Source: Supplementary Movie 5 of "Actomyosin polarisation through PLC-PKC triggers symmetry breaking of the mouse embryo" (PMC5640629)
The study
The authors use inhibitors, injected mRNAs and light-controlled proteins in early mouse embryos to test what role PLC, PKC, RhoA and actomyosin have in setting up cell polarity.

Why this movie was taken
It tests a light-controlled PKC tool in a live blastomere (4-cell stage according to the authors' reply to reviewers; mRNAs injected at the 2-cell stage). CIB1-Zsgreen-CAAX carries a membrane-targeting motif; CRY2-mCherry-PKC-KD carries the PKCα kinase domain. CRY2 and CIB1 are a pair designed to bind under blue light. A defined region of the cell-contact-free surface is illuminated at 458 nm in repeated pulses. Left: CRY2-PKC-KD alone, in a colour scale (no key given; probably blue low, yellow high). Right: CRY2-PKC-KD red, CIB1-CAAX green. Green is seen only in one patch, probably because it was recorded only in the illuminated region; the available text is cut off here. One frame per 20 s; printed clock 00:00:00 to 00:09:00 (9 min). Scale bar 15 µm.

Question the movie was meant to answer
Does the distribution of CRY2-PKC-KD in the cell change during local blue illumination, and if so, where and when?

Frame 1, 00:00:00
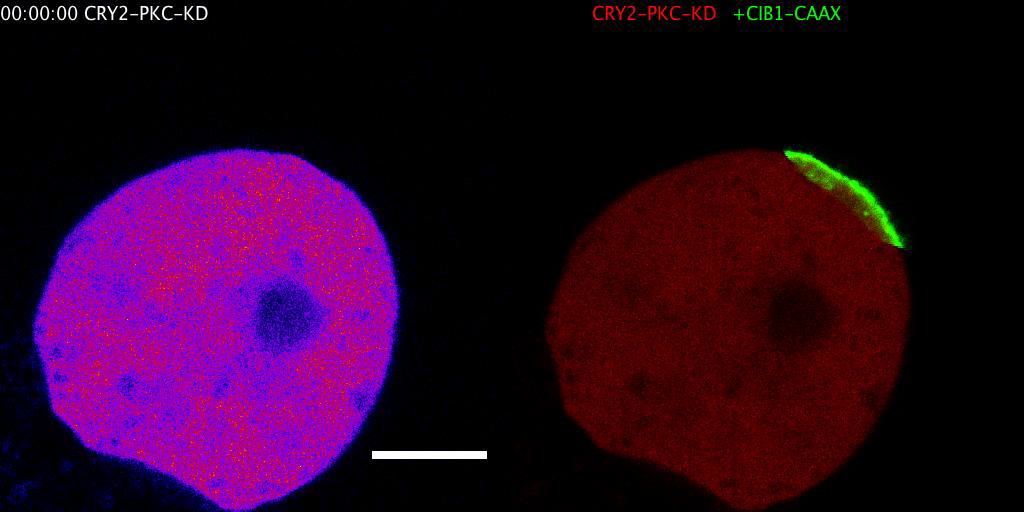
This blastomere, at the 4-cell stage, normally has no apical domain; mouse embryos usually polarise at the 8-cell stage, when actomyosin and then Par proteins gather on the contact-free surface. In that pathway PLC cleaves PIP2 to make DAG and, through IP3, raises calcium, and both draw conventional PKCs such as PKCα to the membrane through their regulatory domains. The tool carries only the kinase domain, so it should lack that lipid- and calcium-sensing address. Blue light is meant to supply a new one: photoexcited CRY2 binds CIB1, which its CAAX lipid anchor holds in the membrane. The experiment asks whether kinase can be concentrated at one chosen stretch of cortex.

At time zero CRY2-PKC-KD is still a cytosolic pool. It fills the cytoplasm fairly evenly, is low in a round area that is probably the nucleus, and is missing from small spots that are probably organelles. The cell edge is no brighter than the interior, even beside the illuminated patch, so no recruitment is visible yet. CIB1-CAAX lines the contact-free membrane there, with some signal just inside; its abrupt ends probably mark the scanned region, and the anchor likely continues around the cell. The indented side probably abuts a neighbour with little or no construct.

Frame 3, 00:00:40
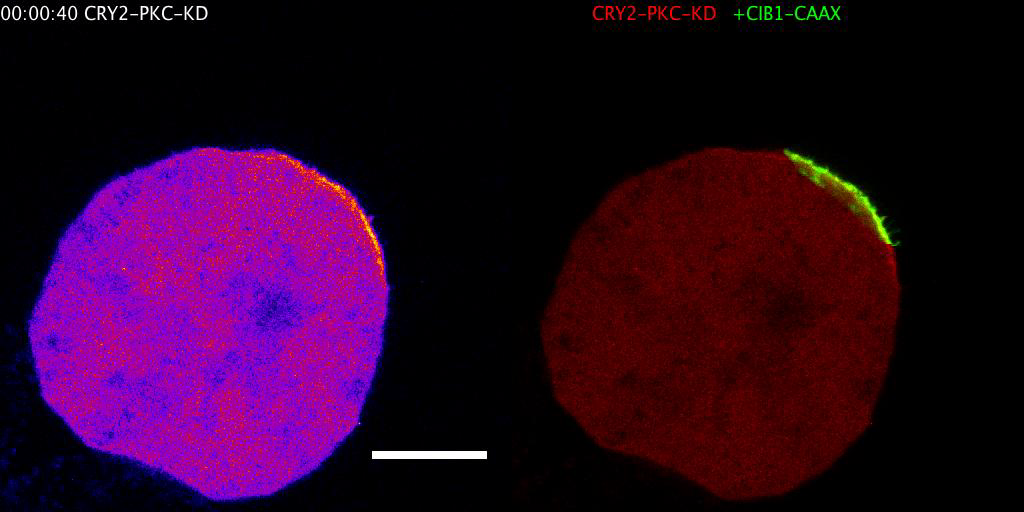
CRY2-PKC-KD is now being captured from the cytosol onto the illuminated contact-free cortex. By 20 s it forms a thin, broken line along the CIB1-CAAX membrane, and by 40 s a brighter, nearly continuous arc, while the opposite cortex stays unenriched. CRY2 and CIB1 are known to bind within seconds of blue light, so the build-up over tens of seconds probably reflects repeated pulses and diffusive supply. Bleed-through from CIB1-Zsgreen is unlikely, since that signal was already strong at time zero without a matching kinase rim.

The arc runs a few micrometres beyond both ends of the illuminated patch, supporting the idea that anchor continues there. Photoexcited CRY2 probably diffuses before binding, or bound complexes slide in the membrane; scattered light could contribute. The cytosol is not visibly depleted, so the captured fraction is probably small.

Fine spikes now project from the patch, perhaps microvilli, but a kinase effect is unproven. The nuclear shadow fades, probably because the nucleus or focal plane shifted.

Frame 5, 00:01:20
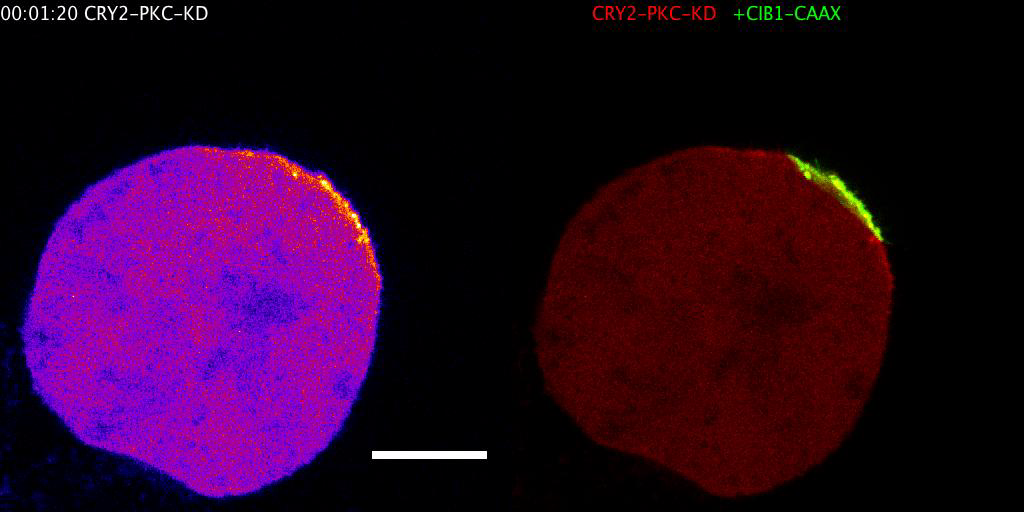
Kinase keeps accumulating at the illuminated cortex, and the captured layer is changing from a thin line into a thicker, uneven band. CRY2-PKC-KD is a smooth, stronger arc at 1:00, then by 1:20 breaks into bright patches. Enrichment also strengthens along the adjoining contact-free membrane on both sides of the patch, most clearly toward the upper flank, while the far cortex remains unenriched. This fits continued cytosolic supply plus spread of activated or bound kinase.

CIB1-CAAX becomes lumpy in roughly the same places. CRY2 is known to oligomerise in blue light, so clusters could gather anchored CIB1; folded membrane, however, would brighten both proteins without true clustering.

The illuminated surface also looks flatter, having moved inward slightly more than the cell's overall drift. Local kinase activity might be altering actomyosin tension there, but cell rotation, a focal shift or a light effect could do the same, and no actomyosin marker is shown.

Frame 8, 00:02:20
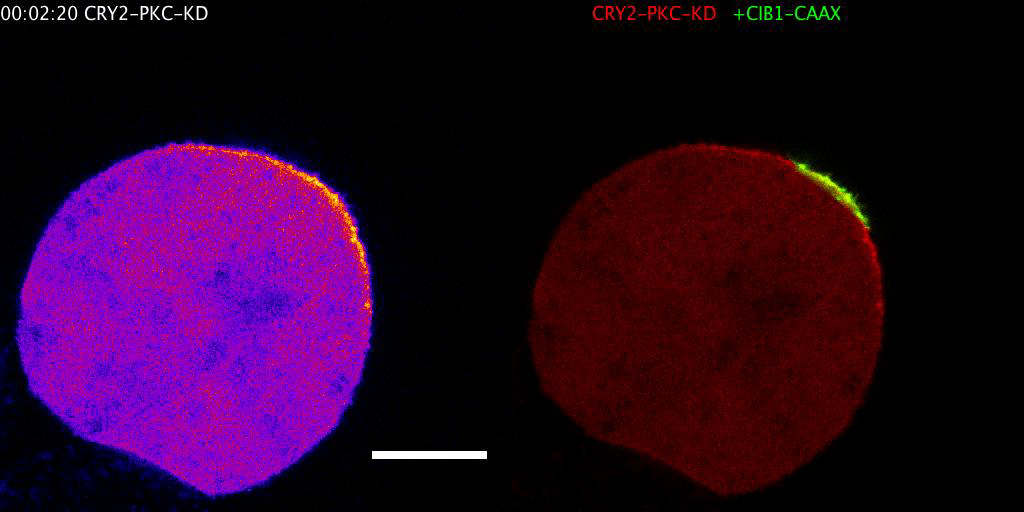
Recruited CRY2-PKC-KD is now broadening along the contact-free cortex more than it is intensifying at the target. The brightest patches lose contrast and merge into a thinner, more even band, while the flanks strengthen, so by 2:20 a nearly continuous arc runs well beyond both ends of the CIB1-CAAX patch. The opposite cortex is still not clearly enriched. Membrane-held kinase is probably sliding laterally, with activated CRY2 also binding unlit anchor nearby; lipid-anchored proteins typically diffuse micrometres within a minute or two.

The recorded CIB1-CAAX patch itself shortens, from about 17 to 13.5 µm of cortex, because the blastomere has drifted inward across a nearly fixed light region. Less membrane is therefore being lit, which could hold down capture at the target and leave recently lit membrane as part of the flanks. This makes it hard to tell slowed capture from a balance between capture and release.

The lumps in CIB1-CAAX even out too, which favours transient membrane folding over stable CRY2 clusters. The surface there, straightest at 1:40, has rounded out again, so the flattening was brief and gives little support for a sustained kinase-driven change in tension.

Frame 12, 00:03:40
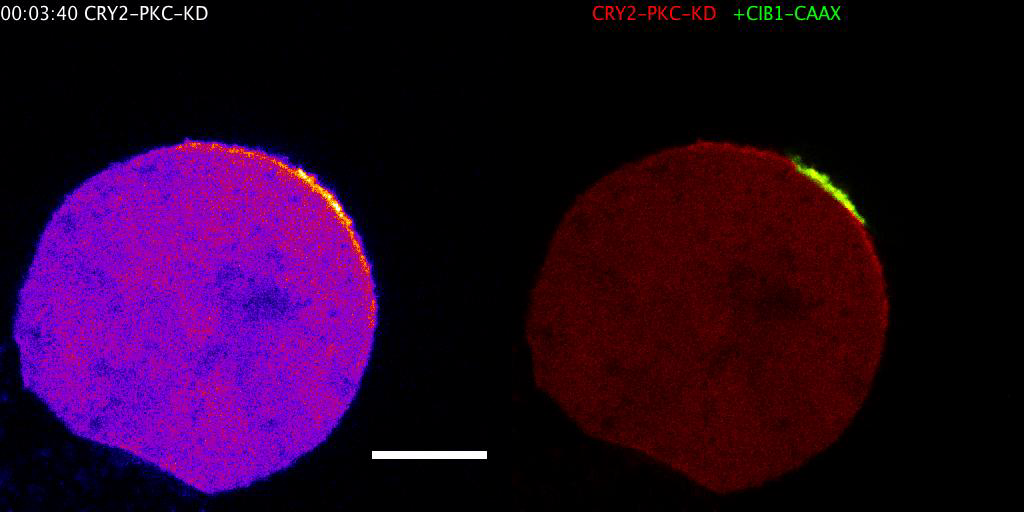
The illuminated cortex is gaining CRY2-PKC-KD again, so the kinase layer regains a clear peak. From 2:40 bright segments reappear within the CIB1-CAAX patch, and by 3:20 to 3:40 they form a short, intense stretch, with a weaker arc still extending along the contact-free membrane on both sides. The lit stretch averages about 2.7 times the cytosol, up from about 2.3 at 2:20, although hardly more membrane is lit. The arc gains little length, and the opposite cortex and contact side remain without clear enrichment. A peak with tapering flanks is what a local source should produce if complexes spread laterally and CRY2 slowly reverts in the dark, though neither process is measured here. In cultured cells CRY2 and CIBN bind in under 10 s but take about 5 min to separate (PMC5309899), so kinase should outlast each light pulse and could build up over several.

The patch has straightened again while the flanks bulge slightly outward. Recurrent flattening keeps a local tension change possible, but rotation or refocusing, which the sharper nuclear shadow hints at, could explain it.

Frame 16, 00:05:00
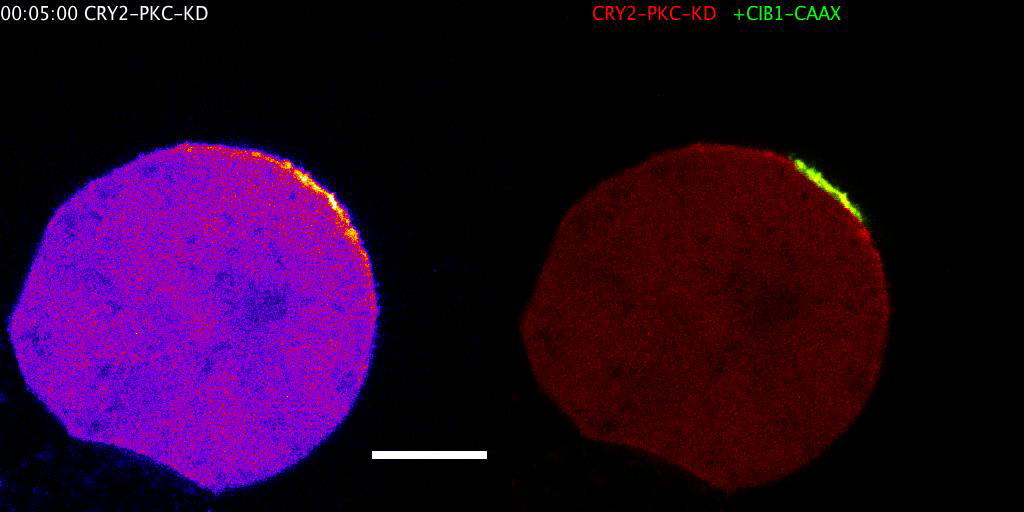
The illuminated cortex now holds its captured kinase at a roughly steady level, while the layer is repeatedly rearranged. CRY2-PKC-KD keeps a strong peak at the CIB1-CAAX patch through 4:20, evens into a longer arc at 4:40, then breaks into bright clumps by 5:00, one just beyond the patch's lower end. Meanwhile the lower flank weakens and shortens, so the enriched zone is not simply spreading further. Capture near the light is probably balanced by release as CRY2 reverts, keeping the domain local. The clumps recall those at 1:20 and again could be folded membrane or CRY2 oligomers.

The blastomere also changes shape far from the recruited kinase: its far contact-free side flattens and becomes angular, and the contact side turns more smoothly concave, probably against its neighbour. Whole-cell cortical contraction or rotation could explain this, which further weakens reading the flattening at the patch as a local PKC effect.

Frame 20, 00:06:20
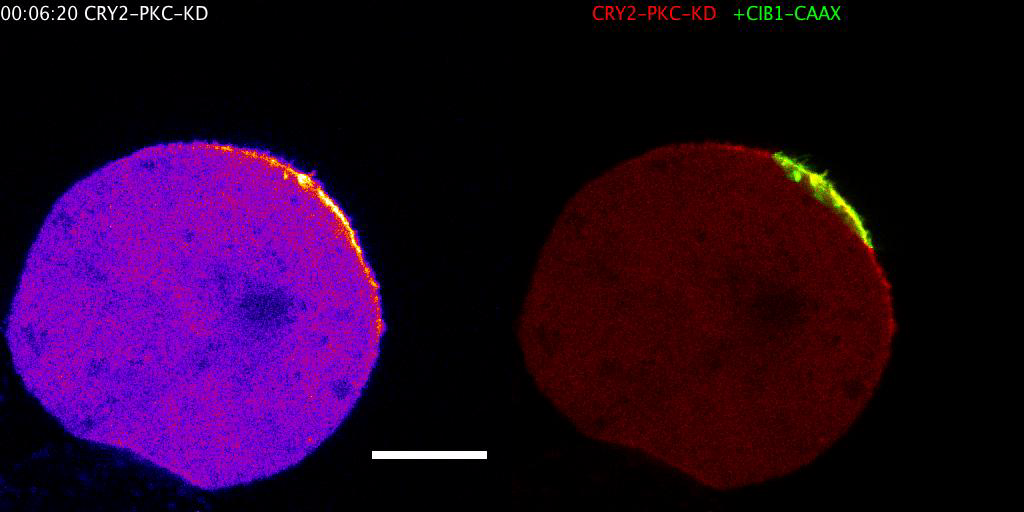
A longer stretch of cortex is now being lit, and kinase capture strengthens and broadens with it. CIB1-CAAX lengthens from about 12 to 18.5 µm between 5:00 and 5:20 and shows a wedge of cytoplasm behind a straight inner edge. The lit cortex moves by only about 0.1 µm in that step, whereas the inner edge jumps about 1.3 µm into the cell and stays there, so the light region was probably moved back over the drifted blastomere; new anchor or a bulging surface is not needed. Anchor appearing within 20 s on membrane that already held kinase supports CIB1 extending beyond the recorded patch.

CRY2-PKC-KD at the lit stretch then climbs from about 2.8 to 3.3 times the cytosol by 6:20, and its lower arc reaches further round the contact-free side than at 5:00, while the opposite cortex remains unenriched. Lighting more anchored membrane probably drives this second rise, so the earlier steady level partly reflected how little cortex was in the light.

At 6:20 both proteins share a bright clump with a spot just inside and a spike outside, probably a membrane fold; endocytosis or CRY2 clustering is possible. The far side also loses its angles and the contact side becomes less concave, so these shape changes look reversible and cell-wide, although the clearer nuclear shadow suggests some focal or nuclear shift.

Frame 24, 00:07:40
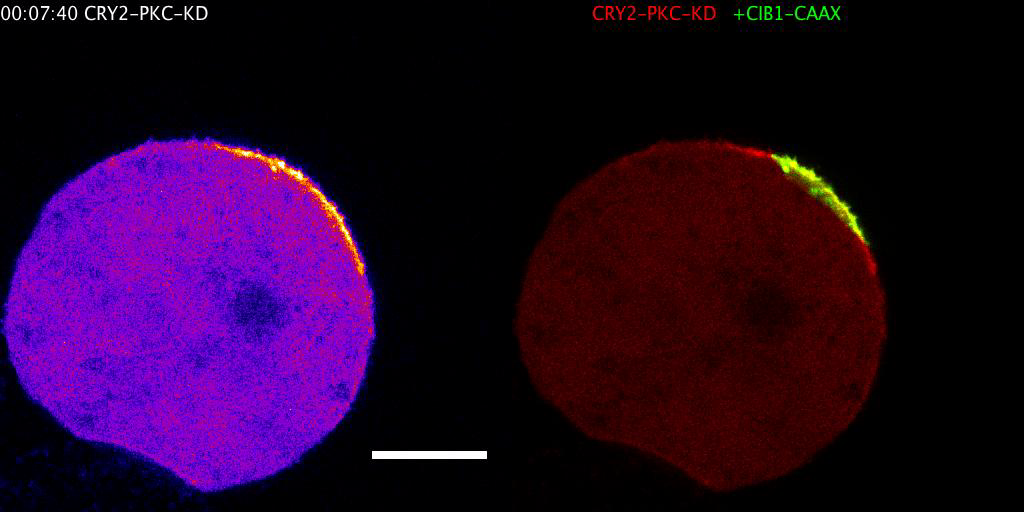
The captured kinase is now being rearranged along the contact-free cortex: the strongly enriched band draws back from the lower flank and brightens toward the upper end of the patch. Its lower arc still trails around the flank as weak beads at 7:00, fades by 7:20, and by 7:40 the bright band stops abruptly about 4 µm below the CIB1-CAAX patch, with only a faint tail beyond, while the membrane above the patch becomes more strongly enriched. The total held at the cortex in this section hardly changes, so the kinase layer is redistributed rather than growing or being lost. The opposite cortex stays unenriched.

The cytosol has dimmed by about 20% since time zero, but steadily and also on the far, unlit side. The cortical excess is only about 4% of the signal in this section, so bleaching probably explains most of the dimming and capture only a small part.

Isolated CRY2 is known to revert in the dark over minutes, so reversion alone probably cannot clear the lower flank within 40 s or leave such a sharp edge. As the flank empties it also draws inward, and the contact side becomes more concave. Cortical contraction may be carrying membrane-bound kinase upward, or slight cell rotation may have replaced that membrane in the focal plane.

The spot just inside the cortex stays beside it and blends into the band by 7:40, favouring a membrane fold over an inward-travelling endosome.

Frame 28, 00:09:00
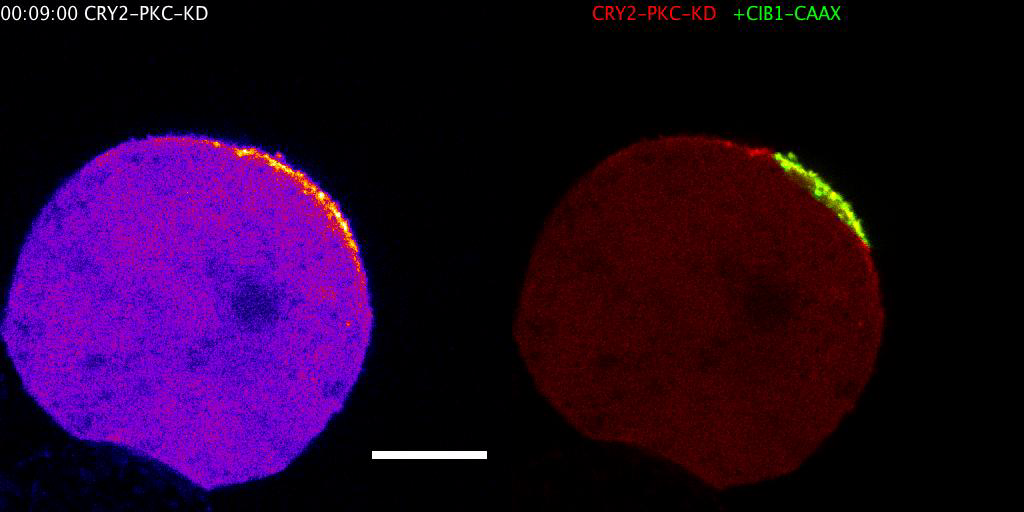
The illuminated cortex is still holding its captured kinase at the end of the movie, at about three times the cytosol, and the enriched zone fades out more gradually at its lower end again. The abrupt lower edge is gone by 8:00. By 8:40 CRY2-PKC-KD tapers down that flank, while above the CIB1-CAAX patch bright beads continue for several micrometres before giving way to a weak line. The edge I described at 7:40 was therefore temporary, and rotation or folding through the focal plane explains it better than lasting contractile transport.

Within the patch the layer breaks into bright segments and spikes, again probably microvilli or folds. The lit surface is also at its flattest, most clearly at 8:20, and remains flatter at 9:00 than at the start, so earlier flattening there was not fully undone. Local tension, rotation or cell-wide contraction could each do this. A tiny spot just inside the lower flank at 8:40 and 9:00 could be a vesicle, but two frames cannot establish endocytosis.

Over nine minutes, kinase reached the lit cortex within 20 to 40 s, spread micrometres beyond it and never clearly enriched the opposite side. Light-controlled recruitment therefore works and stays regional. Without a no-light control, kinase activity readout or polarity marker, the movie cannot show whether recruited PKC triggers polarisation.

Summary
Blue light gives CRY2-PKC-KD a membrane address. Photoexcited CRY2 is designed to bind CIB1, which its CAAX motif anchors in the membrane, and the kinase domain is carried along. At 0:00 the blastomere holds the kinase as a cytosolic pool, low in the probable nucleus, with no cortical enrichment. A thin line forms at the lit contact-free cortex by 0:20 and a nearly continuous arc by 0:40. By 1:20 the layer is thick and patchy, about 2.3 times the cytosol, with weaker kinase on adjoining membrane. The blastomere then drifts inward, so the lit stretch shortens to about 12 µm; kinase there evens out at 2:20, regains a peak by 3:40 and holds near 2.8 times the cytosol to 5:00. At 5:20 the light region was probably moved back over the cortex: the lit stretch lengthens to about 18 µm, and kinase climbs to about 3.3 times the cytosol by 6:20. The lower flank shortens by 5:00, lengthens by 6:20, has an abrupt edge at 7:40 and tapers again by 8:40. The lit cortex remains enriched at 9:00. Continued capture, lateral spread and CRY2 reversion probably sustain this regional gradient, while changes in lit area, membrane folding and cell rotation probably cause much of the fluctuation. The cytosol dims by about 20%, mostly from bleaching probably, since the cortex holds only about 4% of the signal in this section.

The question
Yes. CRY2-PKC-KD moves from an evenly cytosolic distribution to a regional cortical one, first at the illuminated CIB1-CAAX patch by 0:20 to 0:40, then onto adjoining contact-free membrane. The comparison of 0:00 with 1:20, 3:40, 6:20 and 9:00 shows it: the peak stays at or near the patch, the flanks are weaker, and the opposite cortex is never clearly enriched. The movie clearly answers where and when redistribution occurs. It only partly establishes the cause. The unlit cortex is an internal comparison, and kinase rose again after more membrane was lit, but no dark period or CIB1-free cell is shown. With a similar PKCε tool in cultured cells, neither component alone gave recruitment comparable to the pair (PMC9062429). The movie does not test kinase activity or polarisation.

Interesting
First, kinase occupies membrane micrometres beyond the patch, already at 0:40 and still at 9:00. Bound complexes may slide, or activated CRY2 may bind anchor nearby; some flank membrane had also been lit earlier, before the cell drifted. I am confident of the spread, not of its route. Photobleaching recovery of flank kinase, and imaging its decay after the light stops, would separate movement from new binding.

Second, the enriched cortex forms clumps and spikes, notably at 1:20, 6:20 and 9:00. These may be microvilli or folds, perhaps encouraged by kinase; CRY2 clustering is another possibility. My confidence in a kinase effect is low. A membrane dye, an F-actin marker and a kinase-dead construct would test it.

Third, the blastomere's outline flattens and rounds irregularly, its contact side is more concave at 9:00 than at 3:40, and the lit surface ends flatter than it began. Cell-wide tension, a neighbour pushing in or rotation could explain this. Periodic cortical contraction waves occur in most unmanipulated mouse embryos from the 4-cell stage (PMC8982894), so shape change need not come from the recruited kinase; no clear single period stands out here. I am moderately confident of the outline change, but not of its cause. Three-dimensional imaging with a myosin reporter, with and without light, would help.

